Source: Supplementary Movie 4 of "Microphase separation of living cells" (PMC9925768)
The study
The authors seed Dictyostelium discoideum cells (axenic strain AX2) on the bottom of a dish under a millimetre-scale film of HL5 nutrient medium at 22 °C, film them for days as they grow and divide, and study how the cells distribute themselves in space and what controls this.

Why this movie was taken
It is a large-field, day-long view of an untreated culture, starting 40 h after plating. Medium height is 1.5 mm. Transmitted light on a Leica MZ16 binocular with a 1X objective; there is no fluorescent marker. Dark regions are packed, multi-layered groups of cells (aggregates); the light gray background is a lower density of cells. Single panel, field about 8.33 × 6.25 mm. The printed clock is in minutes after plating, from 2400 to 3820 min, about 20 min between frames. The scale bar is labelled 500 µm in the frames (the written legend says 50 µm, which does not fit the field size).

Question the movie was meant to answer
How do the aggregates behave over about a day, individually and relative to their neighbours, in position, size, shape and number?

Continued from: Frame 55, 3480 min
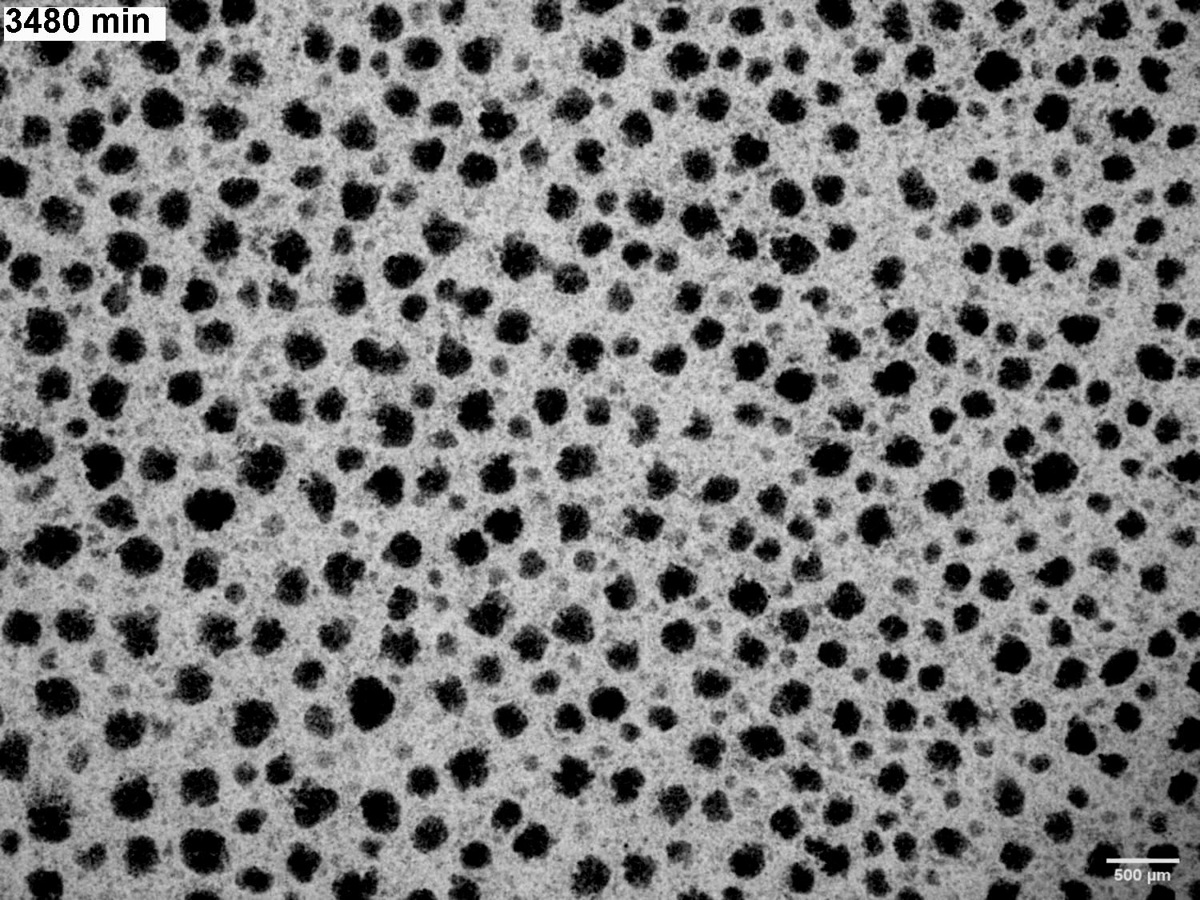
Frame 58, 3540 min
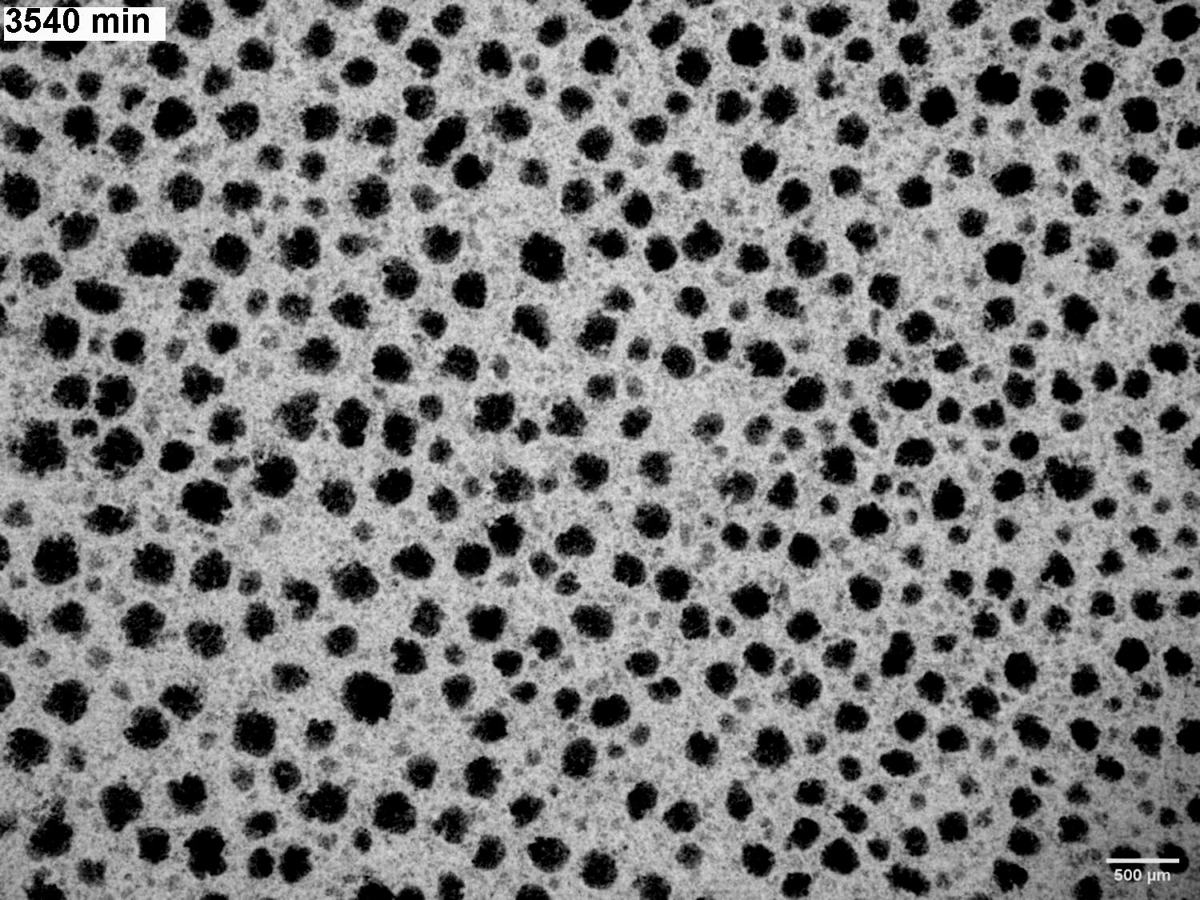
Fusion continues, but one close pair shows that near-contact can persist without it. Two large central aggregates about 280 µm apart, centre to centre, keep a narrow gap through the whole hour while drifting slightly together. Each group is therefore cohesive, but probably sends too few cells across the gap to start adhesion, which again argues against strong mutual attraction.

Other pairs run the familiar course. Just above them, two aggregates about 370 µm apart touch by 3500 min, are still lobed at 3520 and compact by 3540. A pair at upper right and another at upper left, each 230 to 280 µm apart, also join by 3500 and become large single bodies. At left-centre, an aggregate takes in a small cluster at 3520 and is more compact 20 minutes later. These losses are made good: about 370 aggregates remain, since pale clusters darken and enlarge elsewhere.

The 350 µm lower-left mass roughens at 3500, recovers and hardly moves, while a large right-hand aggregate and a central one turn grainy. I see no clear split into two bodies.

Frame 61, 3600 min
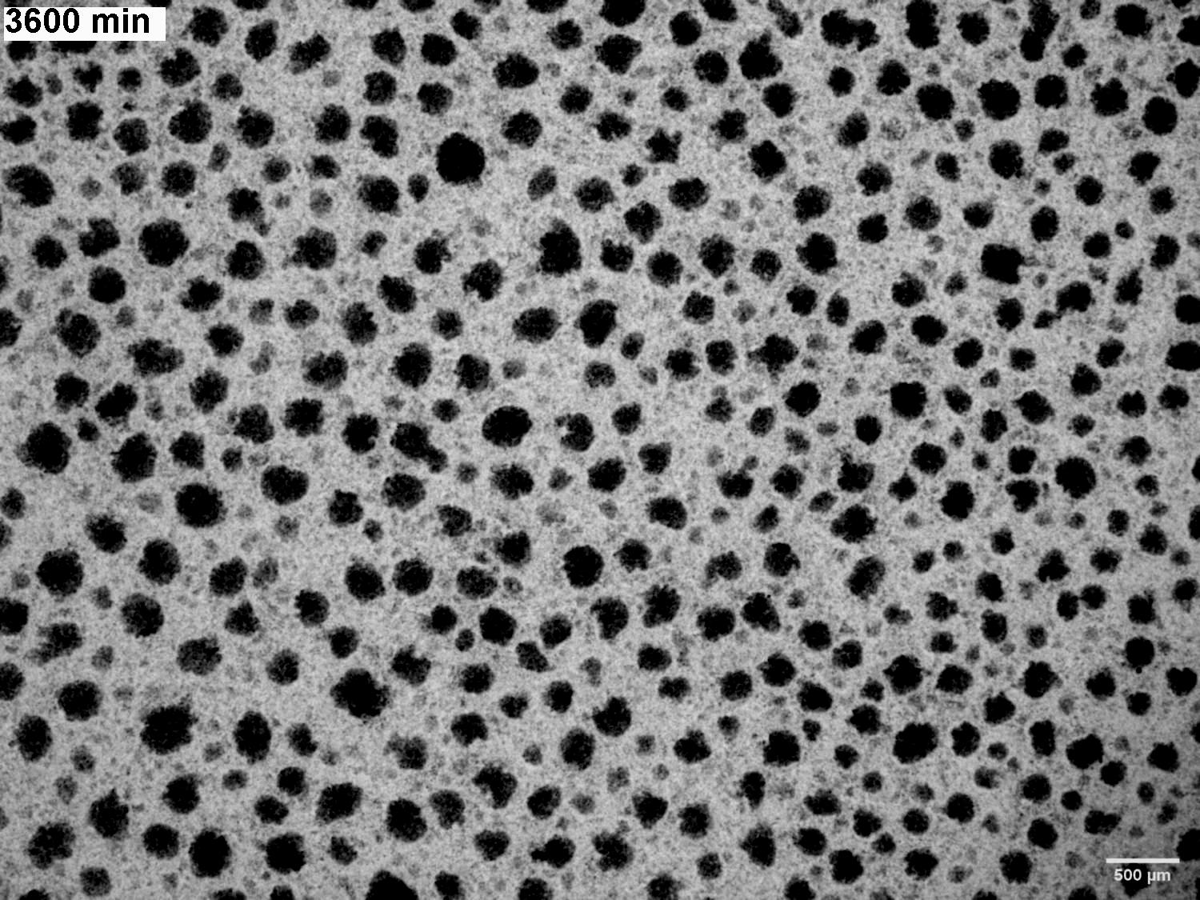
Contact again settles most outcomes quickly, at a steady number of aggregates. In the upper left-centre, a lobed aggregate and its neighbour, about 280 µm apart, touch by 3560 min, are one angular body at 3580 and a dark disc roughly 350 µm wide by 3600. At lower left, another pair about 290 µm apart touches at 3560 and becomes a mass of about 350 µm. Near the centre, a mid-sized aggregate gathers two small clusters into a bent body, then rounds within 20 to 40 minutes, while a larger one absorbs a small neighbour and is still oval.

The two central aggregates that stood a narrow gap apart at 3540 min instead separate, to about 320 µm between centres. Their standoff was therefore not a prelude to fusion, and their cells probably follow diverging local cues, possibly oxygen.

The older large lower-left mass hardly moves and stays rough-edged. Among tracked aggregates the largest are in general the slowest, as expected if the pulls of many cells partly cancel. A small central aggregate opens into a notched crescent, but it does not split.

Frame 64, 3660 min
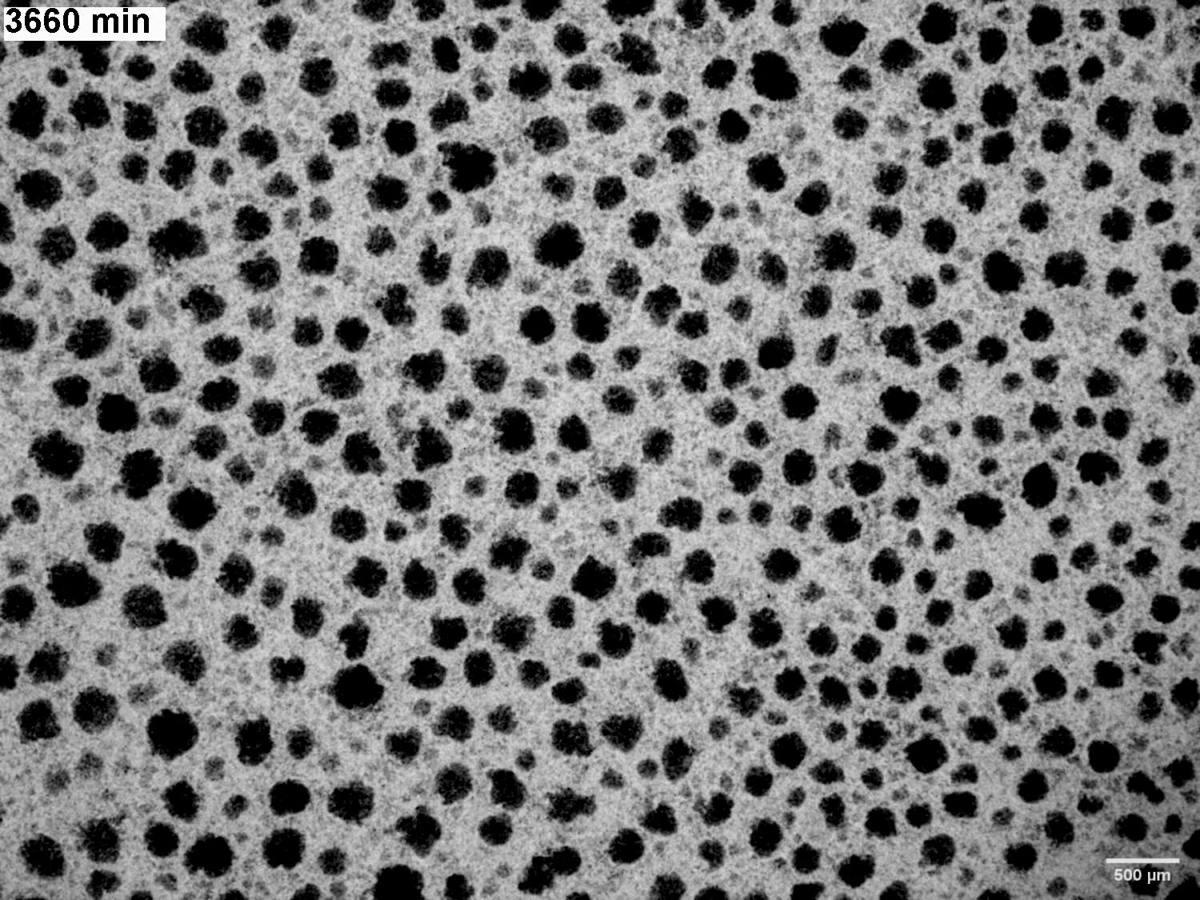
The familiar sequence of contact, joining and rounding repeats, and about 370 aggregates remain. Right of centre, two aggregates about 240 µm apart touch by 3620 min, form one body by 3640 and tighten into an oval by 3660. Just beside them, a large aggregate takes in a smaller neighbour by 3640; its trailing lobe shortens by 3660, as cells probably crawl into greater mutual contact. Near the top, a large aggregate joins another from about 300 µm away and becomes a dark oval roughly 400 µm long.

Some cohesion changes need no partner: a star-shaped aggregate right of centre draws into a compact mass almost in place. The disc in the upper left-centre, roughly 350 µm wide, instead becomes lobed, and a large aggregate to its left spreads into a grainier patch. Fusion therefore does not fix a body's final shape; its cells keep rearranging. Two central aggregates draw only slightly closer and remain separate. I see no clear split, and pale clusters persist.

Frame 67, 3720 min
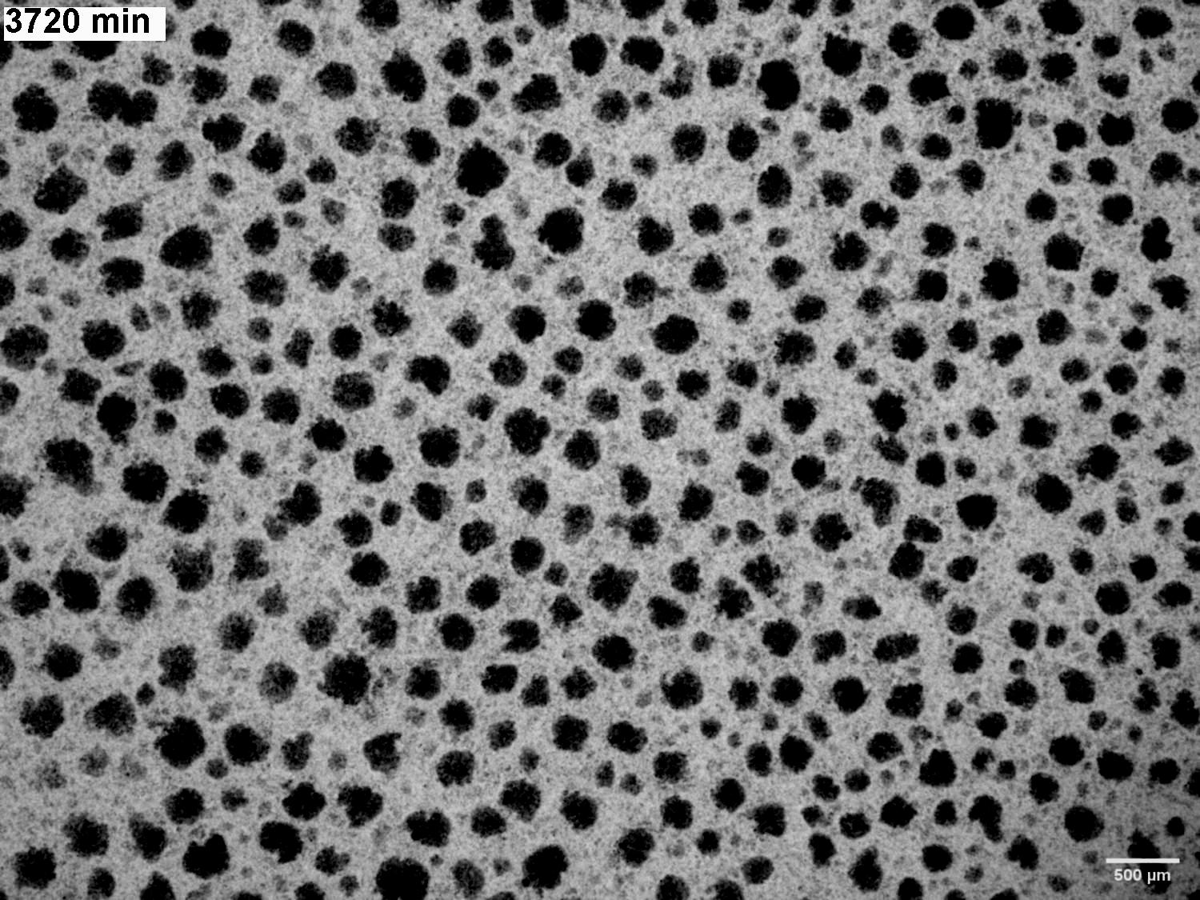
Fusion continues in the same sequence without reducing the number of aggregates. Near the centre, two aggregates about 260 µm apart touch by 3680 min, form one angular dark body by 3700 and a smooth oval about 300 µm wide by 3720. In the upper right, a pair about 300 µm apart is one elongated, grainy body by 3680 and compact by 3700. An upper-left pair has only just touched at 3720 and is still notched.

The two central aggregates that had stayed close now separate from about 360 to 470 µm, so their nearness again led nowhere. Their cells probably follow diverging local cues, with adhesion acting only on contact.

Loosening again proves reversible without a partner. The lobed upper-left-centre body tightens into a dark disc by 3680, and the grainy aggregate to its left follows by 3700. The large lower-left mass becomes ragged by 3720, and another aggregate on the left turns grainy. I see no clear split, and pale clusters persist.

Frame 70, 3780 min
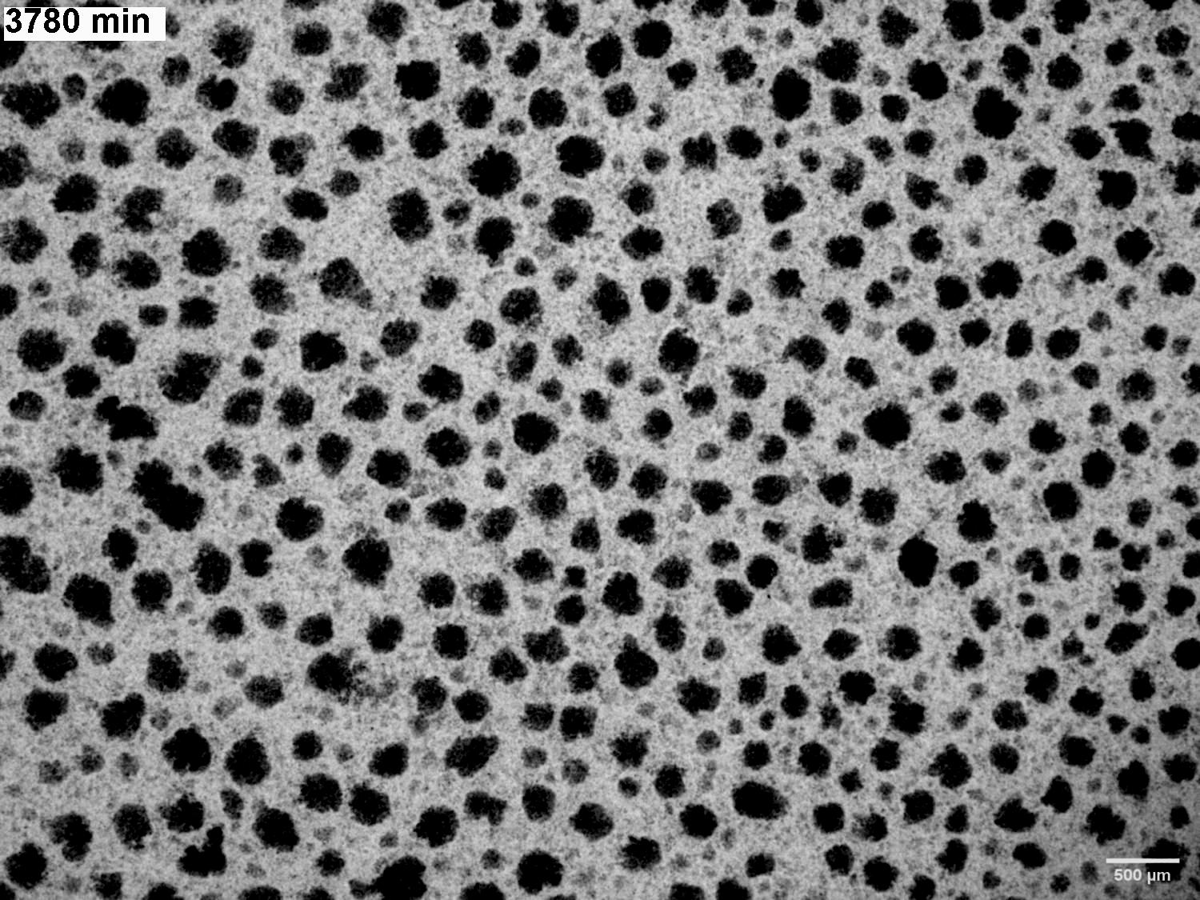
Many pairs join and tighten within this hour. The notched upper-left pair becomes one dark, compact mass. Right of centre, two neighbouring pairs each fuse, with elongated bodies at 3740 min becoming a disc and an oval, both dark, by 3780. Left of centre, a pair about 260 µm apart touches at 3740 and is a compact oval by 3760–3780. On the far left, two large aggregates about 350 µm apart stay distinct until 3760, then form a bar nearly 570 µm long at 3780, so contact between big groups can still lead to joining.

Contact is not always final. Toward the lower edge, two aggregates are linked by a bridge of cells at 3740–3760 min and part by 3780, one keeping the bridge; pulling apart evidently beat adhesion before the bodies mixed.

The ragged, large lower-left mass drifts about 100 µm, ending smaller and trailing a grainy patch of looser cells. Here cohesion may be failing at the rear, which gives better evidence for shedding than raggedness alone, though the patch could still be drawn back in. Two grainy aggregates to its upper left tighten instead. The shared rightward drift is at its strongest so far, about 0.8 µm/min on average.

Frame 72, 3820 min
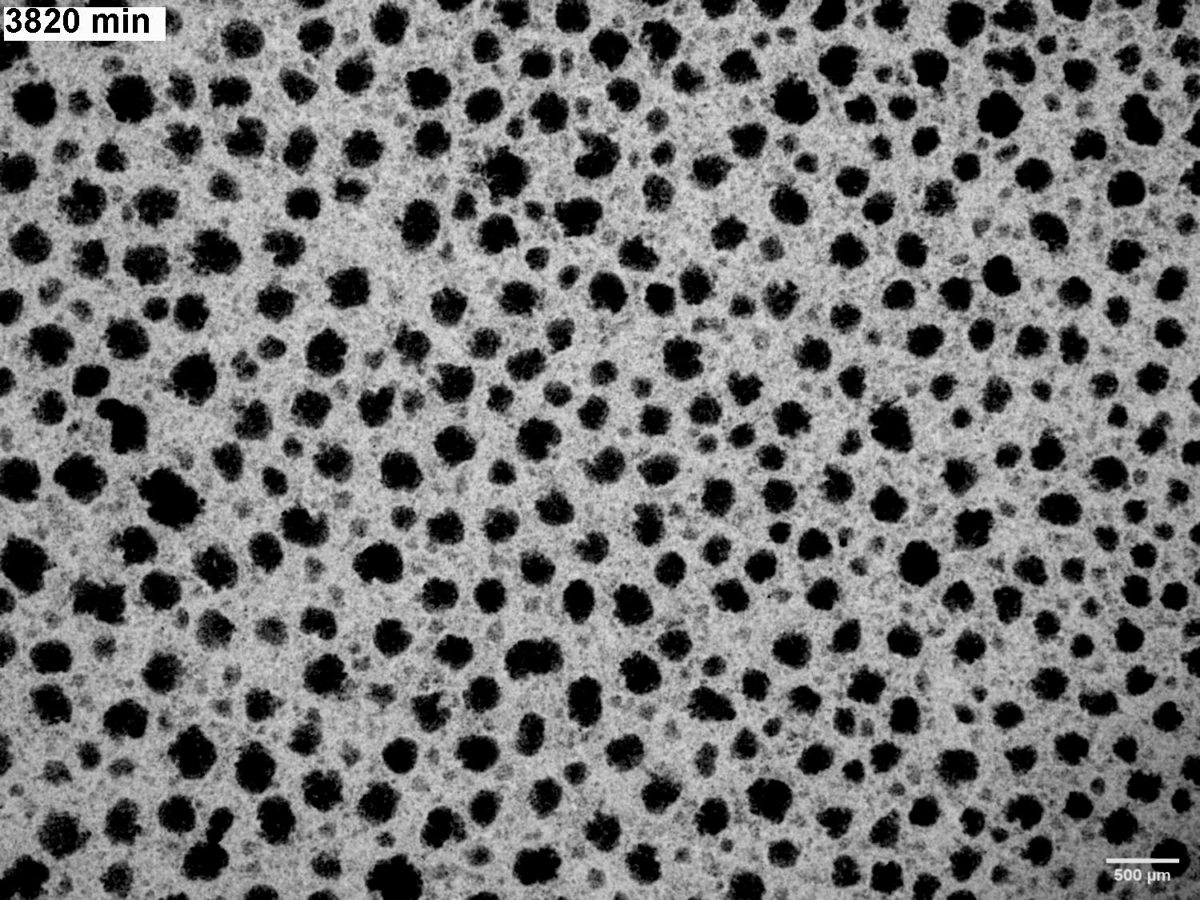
The far-left bar relaxes but is not yet round: nearly 570 µm long at 3780 min, it is about 500 µm at 3800 and a thick, notched oval about 465 by 350 µm at 3820. Most joined pairs are nearly round within 40 minutes, so this very large body lags slightly. New fusions continue at lower centre. A pair about 290 µm apart touches by 3800 and is a 400 µm bar at 3820, and two nearby pairs become ovals.

The lower-left mass has tightened and its trailing patch is mostly gone, leaving a small pale cluster. The cells were probably partly drawn back and partly left behind, so lasting shedding is possible but small. Two upper-centre aggregates turn ragged or notched. Another at lower left carries a narrowly attached dark lobe that had been growing out of the body itself since about 3680; by 3820 its tip meets a paler cluster, forming a dumbbell. It looks like a piece being pulled out, perhaps toward that neighbour, and whether it detaches is unknown.

After a day of fusions about 365 aggregates still fill the field, typically 220 µm wide. Fusion and replacement are balanced in number: isolated pale clusters darken and enlarge over hours into full aggregates, by cell division, gathering from the carpet, or both.

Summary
Dictyostelium amoebae grow in nutrient medium as two coexisting populations: cohesive, multilayered aggregates and a sparser carpet. At 2400 min about 340 aggregates, mostly 120–215 µm wide, are already present and evenly spaced, without converging streams. They crawl at about 2 µm/min, the largest more slowly, reversing, pausing or parting. Neighbours that touch usually become one body and are nearly round within about 40 min, as crawling cells rearrange under adhesion; the largest, a 570 µm bar at 3780 min, is still a thick oval at 3820. Many bodies also loosen and re-tighten without a partner, and a few part after contact or shed small pieces. By 3820 min the typical aggregate is about 220 µm wide, yet about 365 fill the field: pale clusters enlarge over hours and replace those lost to fusion. From about 2920 min aggregates also share a slow rightward drift, reaching 0.8 µm/min, while specks on the dish stay put. In companion movies, calcium removal with EDTA dissolves aggregates within about 10 min, and lowering oxygen to 10% breaks them up, so adhesion and oxygen are real controls; this movie measures neither.

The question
Largely answered. Individually, aggregates move, deform, loosen and recover, and none is seen to keep a fixed outline. Relative to neighbours they approach, stand off, separate or fuse; fusion is clear in many sequences, such as 3680–3720 min, and separation after touching in 3220–3240 and 3740–3780. Tracking finds nearly 400 joinings but only about a dozen partings, of which one is a clear division (2760–2800) and a few are small detached pieces (3100–3120, 3240). Number changes little (about 345 to 365, briefly near 380), while typical width rises from about 170 to 220 µm. Replacement is visible: some 160 pale clusters grew from about 100 to over 165 µm without fusing, typically in 4 h; more were absorbed first or faded. Whether their new cells come from division or from the carpet is not resolved, and 20 min sampling limits tracking of the smallest clusters.

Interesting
First, aggregates on the left become larger and more widely spaced than those on the right: typical width goes from about 177 versus 162 µm to 249 versus 208 µm, although the dark area stays nearly equal on both sides, and the shared drift runs toward the smaller ones. Local medium depth, oxygen or plating density might set preferred size and direction. I am fairly sure of the pattern, not its cause; map oxygen and depth, then repeat with the dish rotated.

Second, compact aggregates reversibly become grainy or notched, for example at 3300–3360 min. Cells may alternate between cohesion and outward crawling, perhaps as interior oxygen falls. The loosening is clear, the cause a guess; combine single-cell tracking with oxygen imaging and adhesion mutants.

Third, 1420 min should allow roughly two to three doublings at typical rates, yet the dark area only rises from about 16 to 27% of the field, less than one doubling. Cells may pile higher, or divide slowly where oxygen is low, as known for this species [PMC8378850], or die. Confidence is low, because dark contrast saturates and hides thickness; count cells, measure height by confocal imaging, and label dividing and dead cells.

